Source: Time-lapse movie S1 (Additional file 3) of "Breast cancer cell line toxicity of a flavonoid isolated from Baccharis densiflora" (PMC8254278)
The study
The authors isolate three methoxyflavones from the Bolivian shrub Baccharis densiflora and test what they do to human breast-derived cell lines. One of them, sideritoflavone, is studied further in JIMT-1 breast carcinoma cells, including proliferation and movement.

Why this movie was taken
It is most likely the control of a set of three (control, 2 µM and 2.5 µM sideritoflavone). This is inferred from file order, as the caption and frames name no treatment. Controls received DMSO only (0.1% in the growth counts). Cells were grown in 6-well plates in serum-containing medium, and treatment began 24 h after seeding. Imaging is label-free digital holographic microscopy (HoloMonitor M4) inside a CO2 incubator; there is no fluorescent marker. Colour is false colour on a printed scale from 0.1 to 23 µm (black, purple, orange, white), probably optical thickness or cell height. Single panel; scale bar 200 µm. Images were taken every 5 min for 72 h, but the file has 426 frames and no clock, so the interval between frames is uncertain.

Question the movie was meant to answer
How do the cells move, and does their number change, during the recording?

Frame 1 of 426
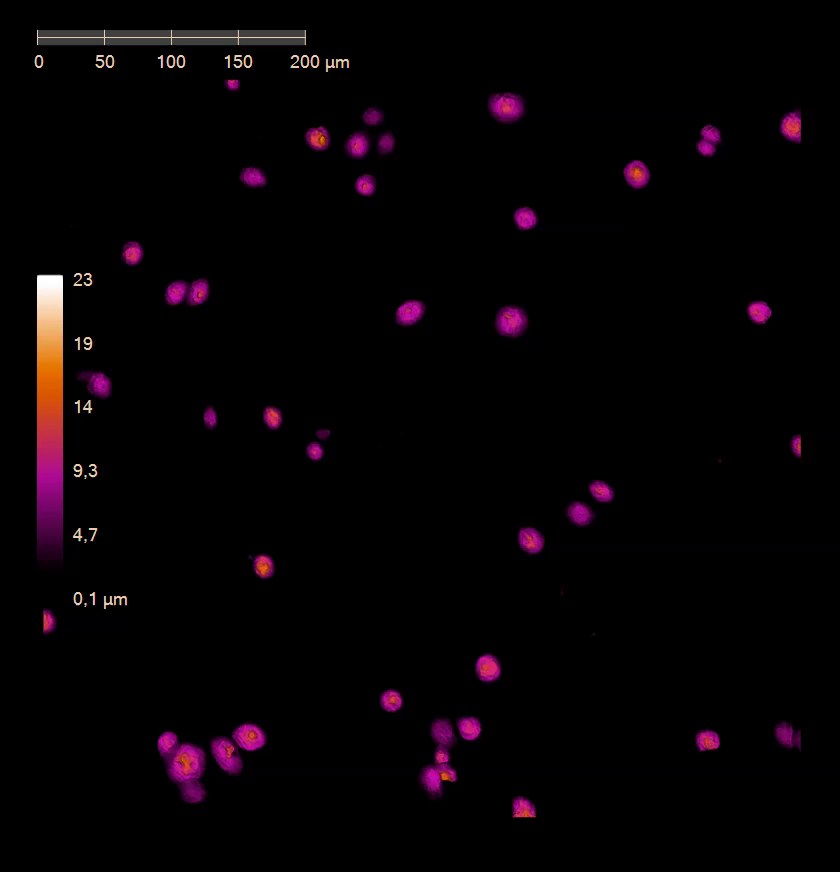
These are JIMT-1 cells, an epithelial-type human breast carcinoma line known from other work to carry amplified HER2 yet resist trastuzumab. On a culture dish such cells grip the surface through integrin adhesions. Actin-driven protrusion and myosin contraction move them, and serum growth factors support both migration and division. Cells that meet can hold together through cell–cell junctions. The holographic signal comes from the delay of light passing through each cell, so it rises with both cell thickness and the density of its contents. It can reveal spreading, rounding, movement and division, but not which molecules drive them.

The population is now sparse: about 40–45 cells or cell fragments, mostly single, with a few pairs and two small clusters. Most cells are compact and round to oval, about 15–25 µm across, with their centres reading roughly 9–16 µm, so they are probably attached but little spread. Very thin lamellipodia could fall below the visible range. The pairs may be recent sisters or cells that met; one frame cannot tell. A few small, thin bodies may be debris or poorly attached cells.

With so much open surface, crowding should limit neither movement nor growth. As the probable DMSO control, this population should show the baseline for both.

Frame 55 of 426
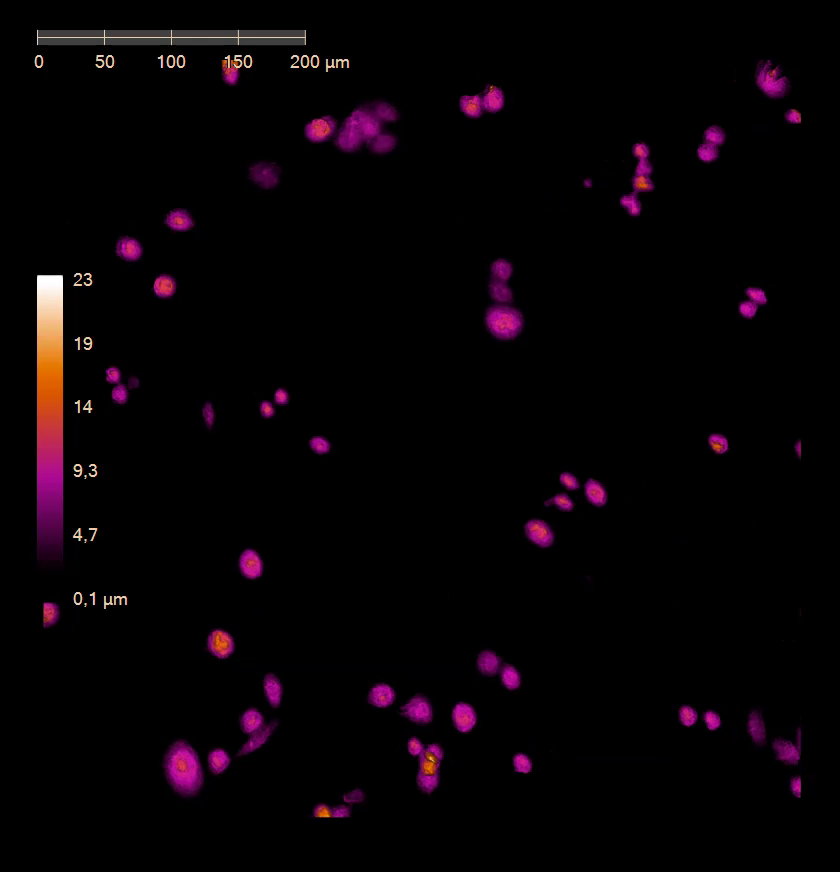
The population is proliferating. Single cells are being replaced at nearly the same spots by two smaller cells, as expected when a mother cell completes mitosis and cytokinesis. At least five such replacements can be followed, some early and several near the end. One large cell first turned compact and optically thicker, fitting mitotic rounding, in which cells generally loosen adhesions and stiffen their actomyosin cortex, before a pair appeared in its place. The count is now roughly 60, partly helped by cells entering at the edges.

One early daughter pair has since become thinner and broader beside a large neighbour, probably re-forming adhesions and spreading. Most sisters stay close, so division probably explains some of the pairs.

Movement is modest and undirected: many cells shift tens of micrometres or less, while the lower-left cluster partly disperses and one cell there becomes spindle-shaped. Four or five cells near the upper edge instead gathered into a thin patch, probably joined by cell–cell contacts.

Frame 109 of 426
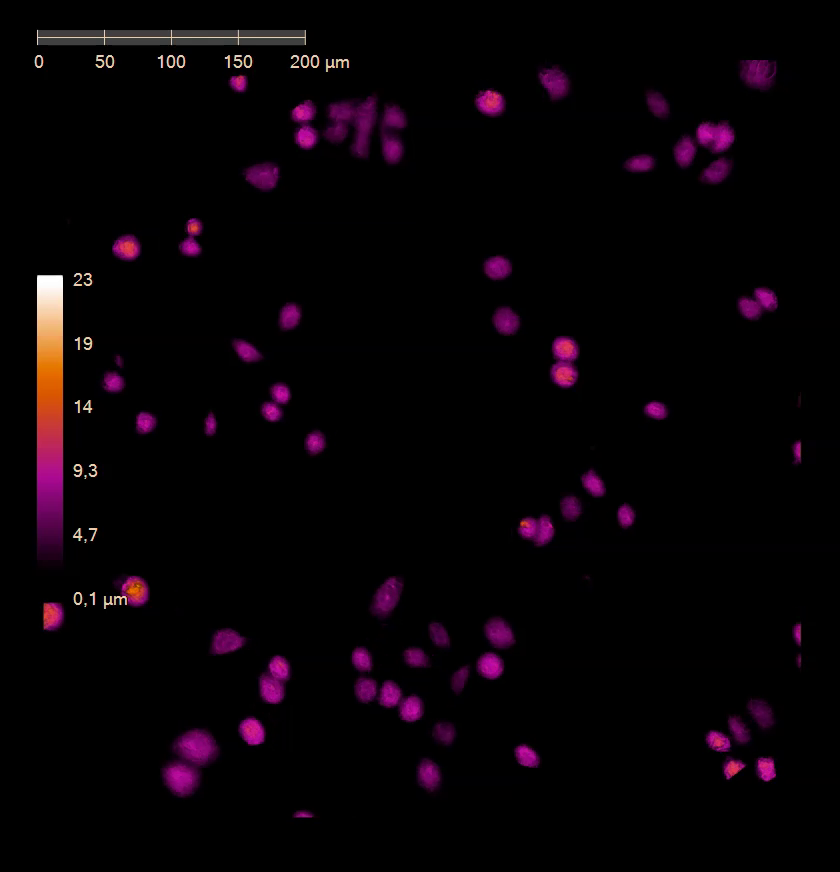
The population keeps proliferating, and several cells show the whole cycle of rounding, splitting and respreading. At least six mothers divide. The largest cell first contracts into a compact, optically thick body, then gives two daughters that flatten side by side and remain unusually large. Their size suggests a mother with extra mass, perhaps polyploid, though holography cannot show DNA content. The large central cell stays rounded across two sampled time points before splitting late; its daughters are still thick, so they have probably not yet rebuilt their adhesions.

Sisters then behave differently. One pair born early thins, elongates and moves about 40 µm apart, while the pair beside the thin upper patch stays in contact. Several cells in the upper-right and lower groups also thin and loosen, fitting stronger spreading and local, undirected crawling.

The count rises only from about 60 to 70, because exits across the field edges can offset births. No death is evident.

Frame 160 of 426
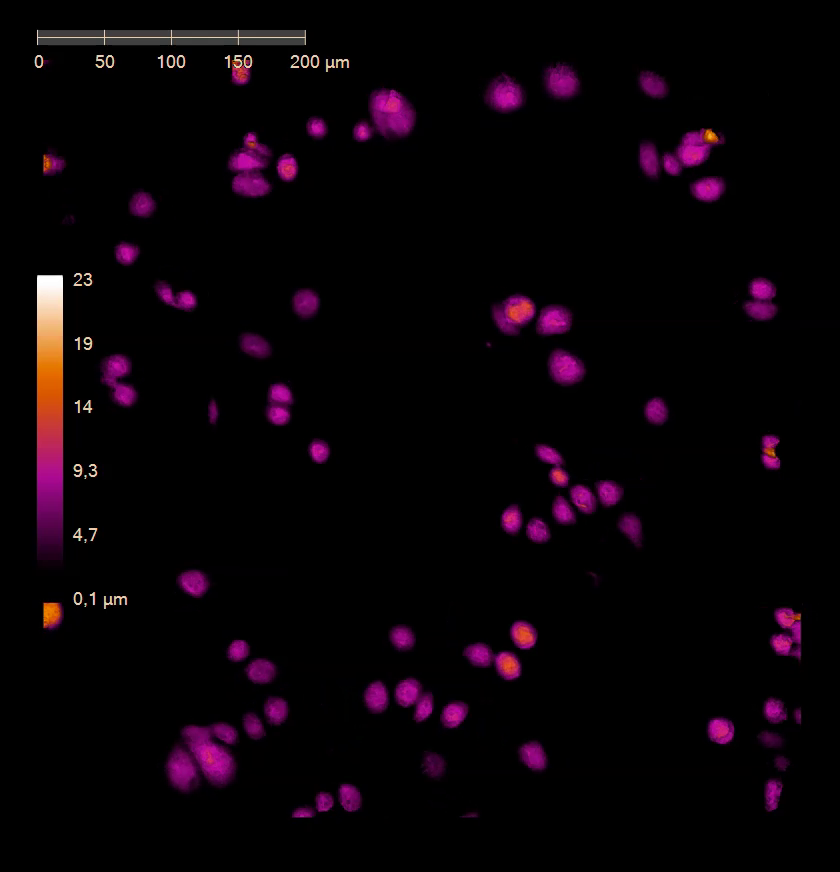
The JIMT-1 cells keep dividing while contacts between neighbours form and break, so local grouping changes faster than number. The thick central daughters flatten, enlarge and move from about 20 to 37 µm apart, supporting re-adhesion after mitosis. A cell above them splits into small bodies that then crowd against a neighbour. The long thin cell at lower centre rounds within one frame (140) and cleaves by 145, and two neighbours below it round up late, probably entering mitosis.

One cell breaks the pattern of modest movement. A compact, thick cell at lower left roams from about frame 121 to 156, covering some 640 µm at about 18 µm per frame but ending only about 115 µm from its start. It keeps a rounded body, trails or pushes out a ragged tail and turns often, which resembles fast amoeboid crawling on weak adhesions; its identity as a typical JIMT-1 cell cannot be proved here.

At far left, two separate cells move together, showing that pairs also arise by meeting. The thin upper patch breaks up, leaving a row and a large clump, probably overlapping cells. One lower-left clump becomes extremely thick, then a small dense body remains beside a neighbour and disappears: possibly a dying or detaching cell. The count is roughly 75–80, still affected by edge traffic.

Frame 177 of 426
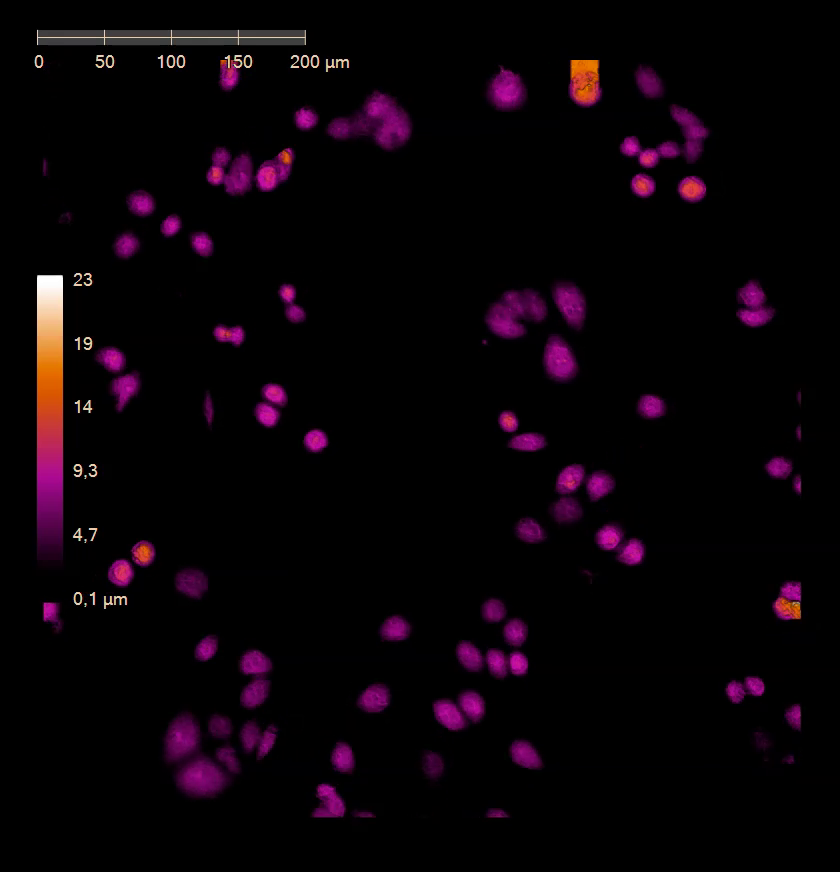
The JIMT-1 population is dividing briskly, and at least five mothers complete mitosis. In the left-central area, two thin, spread cells round up into compact, optically thick bodies at almost the same time; one cleaves at frame 172 and the other by about 178. They are sisters, born from one mother at frame 59 and neighbours ever since, so both completed a cycle of about 115 frames nearly in step. Inherited cycle timing would explain this: in other human cancer cells, cycle lengths correlate between related cells (PMC7018508). A shared local cue remains possible. In the lower centre, the two rounded cells both split early, and their four daughters then thin beside a neighbour, consistent with re-adhesion. A rounded cell at lower right elongates and cleaves as well.

Migration reshapes groups separately from division. The six-cell right-hand group rearranges over tens of micrometres but still has six cells, so its new close pair probably formed by meeting. The crowded central cells flatten into a thin cluster, and small neighbours spread out around the giant daughters. Two upper-right cells are now rounded and thick, perhaps entering mitosis. The count is about 80–85, with no clear death.

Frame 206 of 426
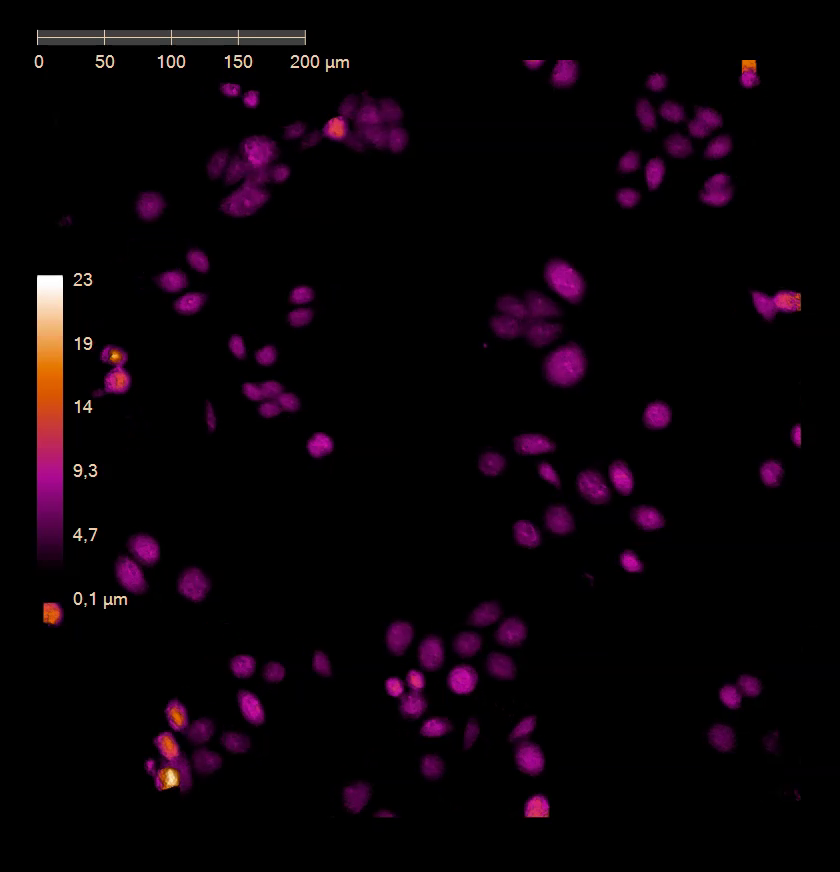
The JIMT-1 population is still accelerating through divisions, raising the count to roughly 95–105. Both giant sisters re-enter mitosis close together: the lower contracts and thickens first, then the upper, leaving several thick bodies where two broad cells lay. Their mass therefore did not stop the cycle, although overlap hides exactly how each divided.

The left-central pair also rounds up nearly together and yields four daughters that flatten into one cluster, fitting shared timing between sisters. The two rounded upper-right cells I suspected of entering mitosis did divide, and their group then spreads out. Further mothers cleave at lower centre and lower right.

One isolated left-central cell behaves differently: it splits in two, but the halves press back together and end as one round body of about the original size. This could be failed cytokinesis giving a binucleate cell, or tightly overlapping sisters.

At far left, two neighbours thicken, one with a very dense spot, fitting mitotic rounding or early damage.

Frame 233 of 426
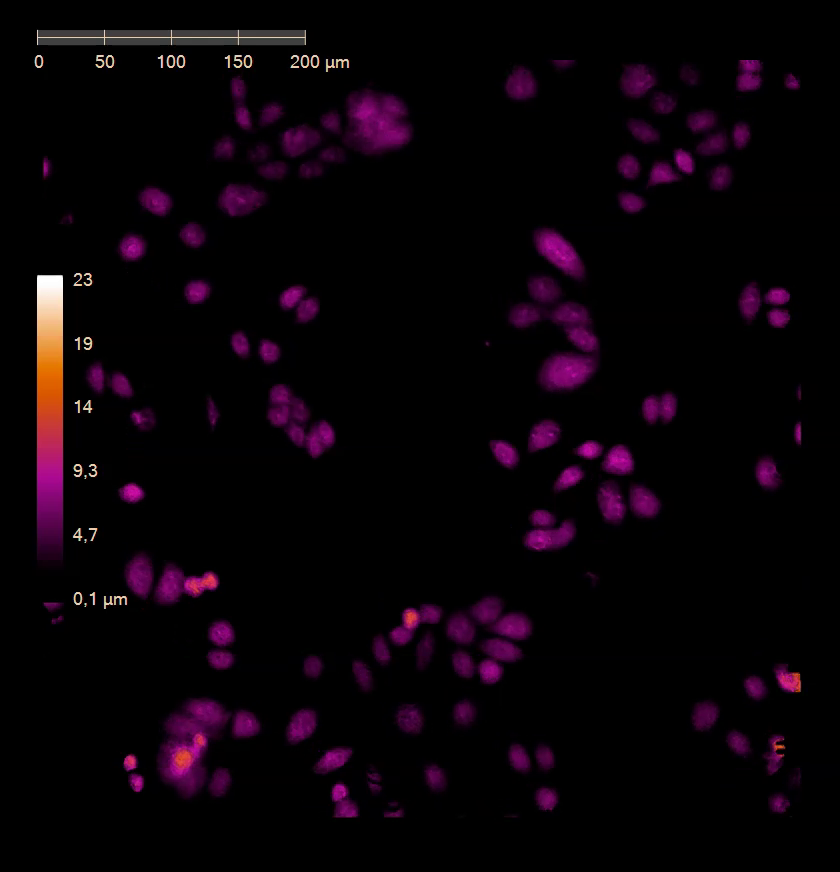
The population keeps growing through mitosis, with at least five mothers dividing and the count reaching roughly 115–125. One lone lower-left cell shows the sequence clearly: it rounds and thickens, then separates into two daughters about 27 µm apart but still joined by a thin strand, probably the intercellular bridge left by cytokinesis. They then draw back to about 12 µm, perhaps as tension or renewed contact pulls them in. In the lower-centre pair, one daughter thins before its sister, so re-adhesion is not simultaneous.

At far left, the two thick neighbours give way to about four thinner cells and the dense spot disappears, favouring mitosis over damage. The isolated left-central body again shows a cleft as it joins its neighbours, making tightly pressed sisters likelier than the failed cytokinesis I suggested.

The upper patch compacts and thickens while its neighbours disperse. In the lower-left group, broad cells respread around a persistent thick core, either overlapping cells or cells that have not re-adhered.

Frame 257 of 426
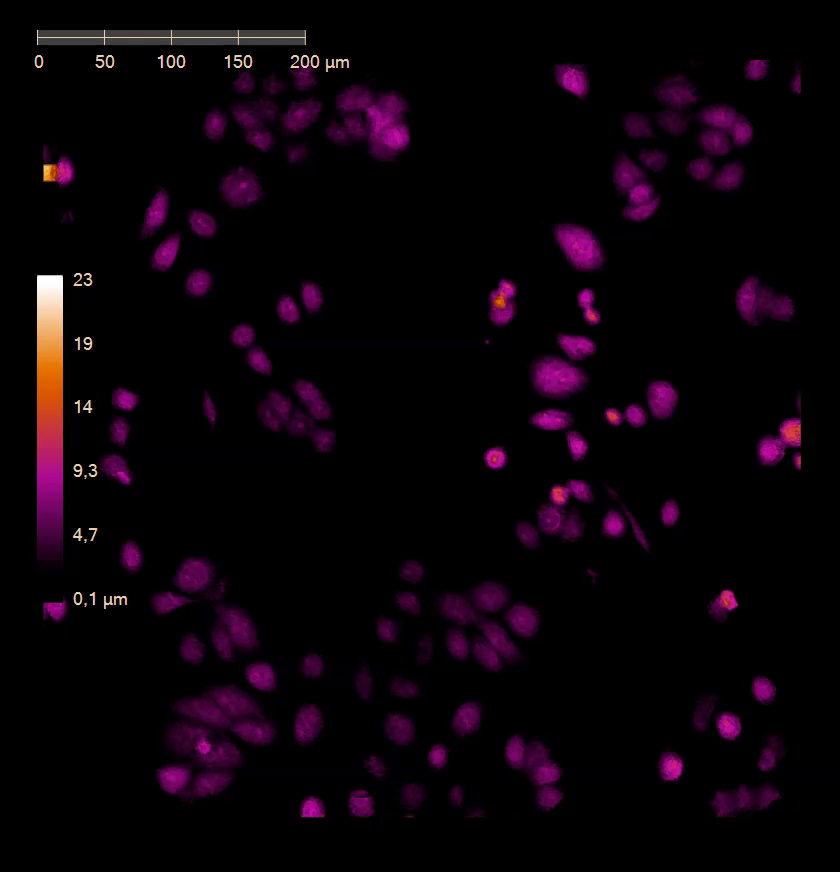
The JIMT-1 cells go through a local burst of mitosis at right-centre, where at least six mothers divide and the count rises to about 125–135. The two largest cells here are the daughters of the big central mother that divided by frame 97; they are a separate lineage from the lower-left giants. Between and beside these two large sisters, three medium-sized cells round, thicken and cleave one after another, while three more do so just below. Such clustering probably reflects related cells with similar cycle timing, though a shared local cue is possible. The newest daughters remain small and thick; earlier ones already flatten. Neither large sister divides now.

At lower left, the thick core thins as broad neighbours spread, leaving one small dense body. This favours delayed re-adhesion or overlap over lasting damage. The bridged sisters nearby also move and flatten.

Shape change is marked elsewhere: one cell below the burst becomes a spindle about 55 µm long, fitting polarised stretching. At upper right, crescent-shaped cells press around a rounder one, probably through close packing; internalisation cannot be shown here. No death is clear.

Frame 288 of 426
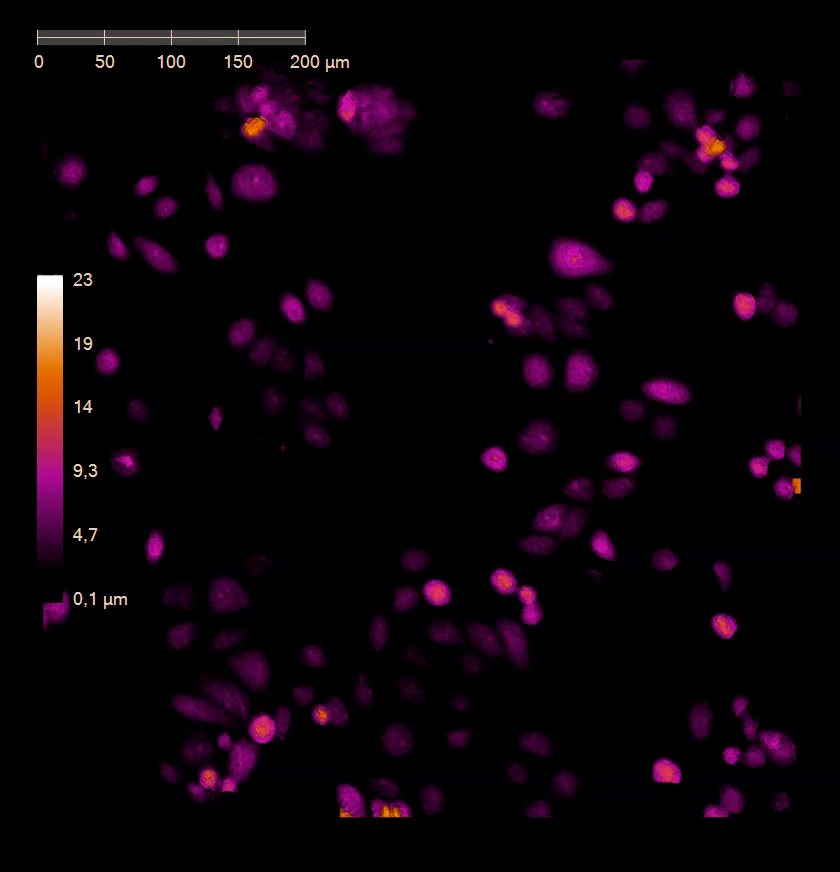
The two giant right-centre sisters, born from the central mother by frame 97, enter mitosis only about three frames apart (266 and 269) after some 170 frames, yet end differently. The lower one stays a compact, very thick sphere for about ten frames, then splits at 276 into two similar daughters that thin and spread side by side. The upper one forms about three thick lobes at 278, but is a single body again by 281 and flattens into one smooth cell whose footprint and optical volume are within about 10% of the cell before mitosis. This fits a multipolar division with failed cytokinesis, in which the furrows regress and one cell keeps all the chromosomes. Extra centrosomes commonly cause this in large, polyploid cancer cells, but spindles and nuclei are not visible here. Tightly overlapping daughters are less likely, given the single outline.

Elsewhere, division continues: a cell between the giants rounds and leaves a pair that stays thick, and the upper-right group gains a dense knot of rounded cells. There, the crescent cells separate from the rounder one, arguing against lasting internalisation. The count is roughly 140.

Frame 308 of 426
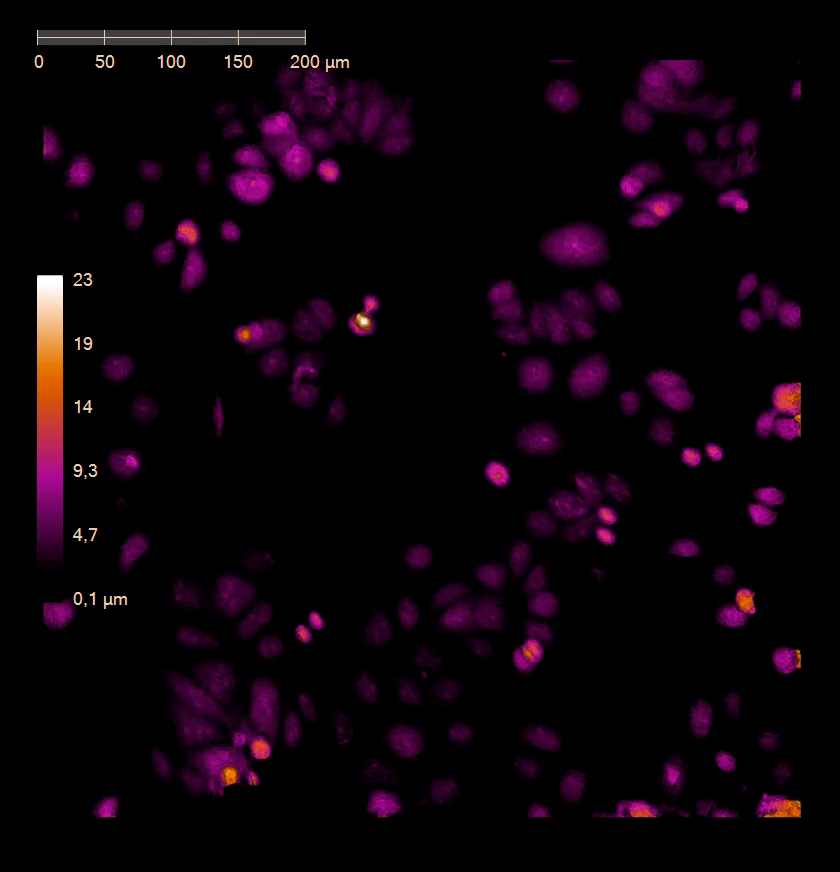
The JIMT-1 cells go through another wave of mitosis, with at least six mothers dividing and the count reaching roughly 150–160. At right-centre, two neighbours round up, move closer, thicken together and cleave almost at once into two pairs, which stay small and thick. At lower centre, two rounded cells split early into a chain of small bodies that soon flattens into a row among longer neighbours, so respreading follows within the interval. A fresh pair at lower left and a cleft cell at lower centre are dividing now.

The left-central group also rounds and divides, but one body there is now extremely thick, near the top of the scale. Stacked daughters or a rounded, damaged cell could both explain this.

The upper giant cell stays single and broadens, supporting failed cytokinesis, while the lower giant's two daughters remain separate. The upper patch loosens into distinct cells and the upper-right knot spreads out, fitting re-adhesion and local crawling after division. Large open areas remain, so space is probably not limiting growth.

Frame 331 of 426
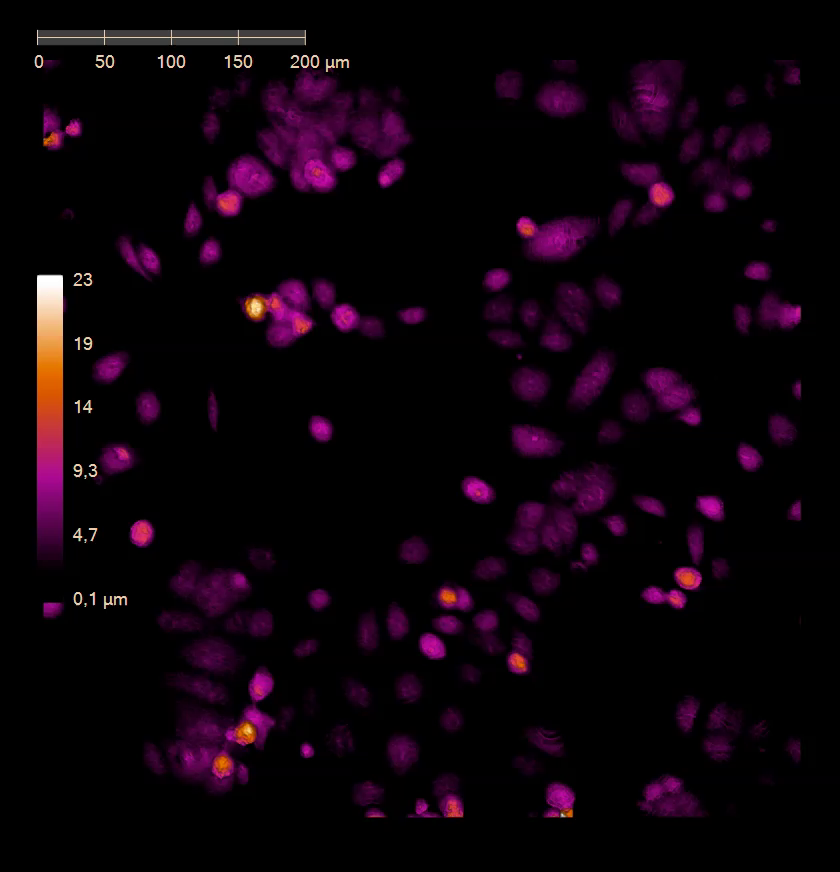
The JIMT-1 cells divide in a tight local wave. In the left-central group, three neighbours round up almost together; at least two cleave into small bodies that crowd together, while the outermost stays round and very thick, perhaps still in mitosis or damaged. The earlier extremely thick body beside them separates into one larger and two smaller cells that partly flatten, so damage is less likely than the stacked daughters I considered.

Around the upper patch, at least two more cells divide, and its members draw back into a dense clump, fitting renewed cell–cell adhesion. The fresh lower-left sisters thin and move from about 13 to 36 µm apart.

Contrary to my last note, the cleft lower-centre cell did not clearly divide: a thick body persists there throughout, suggesting overlap or prolonged rounding. The upper giant remains single, although a small rounded cell now abuts it. One thick round cell arrives at upper left, drifts tens of micrometres and disappears, so it was probably loosely attached. The count is roughly 160.

